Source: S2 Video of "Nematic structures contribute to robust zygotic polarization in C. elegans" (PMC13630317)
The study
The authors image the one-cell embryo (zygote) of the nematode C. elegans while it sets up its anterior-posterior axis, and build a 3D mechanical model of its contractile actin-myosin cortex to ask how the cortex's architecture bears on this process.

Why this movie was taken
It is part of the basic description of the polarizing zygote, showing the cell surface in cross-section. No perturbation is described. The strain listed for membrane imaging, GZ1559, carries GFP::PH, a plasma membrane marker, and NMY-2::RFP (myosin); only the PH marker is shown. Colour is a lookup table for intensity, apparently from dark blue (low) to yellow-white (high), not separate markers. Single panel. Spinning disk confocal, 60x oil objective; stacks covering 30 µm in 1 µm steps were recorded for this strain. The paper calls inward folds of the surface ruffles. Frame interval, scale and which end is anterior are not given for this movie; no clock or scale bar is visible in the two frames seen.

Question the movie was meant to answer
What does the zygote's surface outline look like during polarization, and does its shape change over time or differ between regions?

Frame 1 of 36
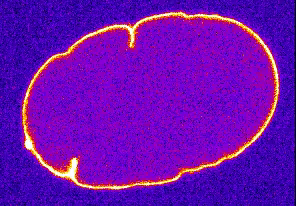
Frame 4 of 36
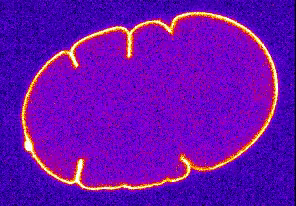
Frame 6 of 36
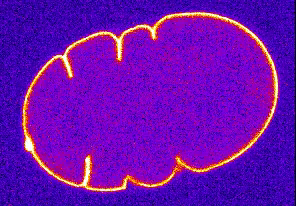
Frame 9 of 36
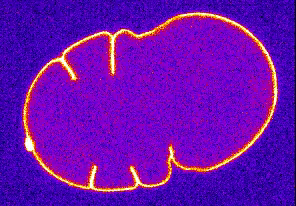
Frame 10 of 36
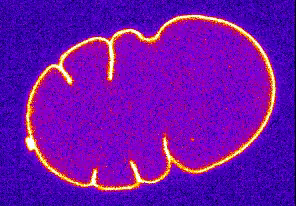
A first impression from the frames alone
One anterior fold moves posteriorly while the ruffles facing it move anteriorly. On the first flank every ruffle drifts anteriorly, and the foremost nearly reaches the anterior pole region by frame 13. On the opposite flank the old deep fold and the newer ruffle behind it move the other way, toward mid-length, through about frame 11, while the cap-side fold approaches them. Simple pole-directed flow predicts anterior drift on both flanks. Inference: the flow may converge on a patch of the opposite flank rather than on the anterior pole, so surface from the first flank passes over the pole. An off-axis cue or local strong contraction could do this.

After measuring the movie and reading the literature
Egg surface turns as its axis straightens
In this one worm egg, folds on one side move forward while two folds on the other side move back, as if the front of the cell surface were sliding over the pole, which is probably a mild form of the known turning that lines up the body axis with the long axis of the egg.

The deciding test is missing: S2 shows membrane only, so neither myosin velocity nor centrosome side can be read in this embryo. What follows rests on one embryo, one plane and six folds.

The first reader noticed that folds on one side of this zygote move towards the anterior pole while those facing them move away. The pixels bear this out. I unrolled the outline and followed each fold. In frames 1-9 the old deep fold on the lower flank slides posteriorly at 3.3±0.2 px per frame and the younger one behind it at 2.4±0.4. All three upper folds slide anteriorly, at 2.3, 3.1 and, at the cap edge, 7.3. The lower cap-side fold moves anteriorly at 2.7, so five of six folds share one sense of rotation. The outline and polar-body spot hold still. Frames 10-14 look like a change of focal plane, and I discount that part of the claim.

All four folds between the cap edges move as if the anterior surface were sliding over the pole, and their frame-to-frame steps on the two flanks vary together (r about 0.8 by hand). The turn is not rigid, and one fold pauses. The centre of the posterior cap, taken midway between the two cap-side folds, starts about 20 px off the pole on the lower flank and moves poleward in the same sense. That is the geometry of axis convergence, the known correction by which a posterior domain induced off the long axis turns to the nearest pole.

The paper's S3 movie provides a positive comparison with myosin and a visible centrosome. While the centrosome travels to the pole, foci run over the anterior pole at about 5 px per frame, and those on the centrosome's own anterior flank run posteriorly before reversing. The signal is clear in only one window, frames 34-47. It argues against the first reader's idea that the sink lies opposite the centrosome. S1 shows only pole-directed flow on one face, which does not repeat the finding but cannot exclude it.

The source describes axis convergence for S3 and in simulation, and uses S2 as ordinary polarization; its figures could not be viewed. Klinkert 2019 already reports relaxation of a lateral PAR-2 domain to the pole, and Bhatnagar 2023, not opened, named and modelled the process. This is a new case of a known kind: opposite fold drift is seen, turning is the likely reading at about 70%, and its cause is untested. Sliding folds or a local contraction remain possible. Myosin velocities from the existing stacks would settle it.

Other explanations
1. Folds slide as waves, or A moves because it unrolls (13%). For: no material marker in S2; A shortens in frames 7-10. Against: A moves steadily in frames 1-6 while still deep; A and B move in parallel; bright scars persist at fold sites; foci themselves move this way in S3. Not excluded.
2. Off-axis strong contraction on the lower flank without turning (12%). For: C approaches A and B, and C's direction alone fits convergence on that patch. Against: it does not by itself predict a cap centre moving poleward, or D+E stepping together with A. Myosin imaging would decide; not testable here.
3. Focal shift or embryo drift (under 3% for frames 1-9; likely for details in 10-14). Frames 1-9 are stable in size, tilt and polar-body position.
4. Chiral flow or rolling about the long axis (about 3%). It is perpendicular to the section and would not itself give opposite AP drift, although oblique folds carried through the plane could mimic part of it. A single plane cannot test this.

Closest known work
PMC13630317 (source, passages opened) is the nearest: axis convergence with rotation of the embryo, S3 Video. Same: the kind of motion. Different: shown for a declared lateral case, not the S2 embryo.
PMC6417861 (Klinkert 2019, passages opened) is the nearest outside paper: the PAR-2 domain relaxes to the nearby pole after lateral sperm entry, in theory and in control embryos, citing Goldstein and Hird 1996 and Mittasch 2018. It follows the posterior domain; the passages opened do not mention anterior folds.
Left as new: in one embryo presented as ordinary, anterior membrane folds appear to show a small turn of this known kind.
Bhatnagar et al. 2023, named by the source as the axis convergence study, was not found in PMC and not opened; it may already show anterior cortex turning.
PMC7848089 (review, passages opened): ruffles and the expanding smooth domain, with no opposite drift in the passages retrieved.
PMC6803361 and PMC11194556 (abstracts only): rotation at cytokinesis, a different stage and driver.

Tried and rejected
A depth-below-hull kymograph was swamped by noise and replaced by the straightened band. The frame-shuffle null was not significant and is ill-suited. Cross-correlation failed on the cap edge C (mean +2.71±2.37, jumps of ±10 px), so C rests on peak tracking alone. PIV of S1 gave pole-directed flow on both halves of the visible face in every period: no opposite flow, though a single face is a weak control and early values may include pulses. Frames 10-14 were rejected for velocity because of the apparent focal jump. Not run: tracking of the simulations, and any myosin or z-stack test of S2, whose data are not supplied.

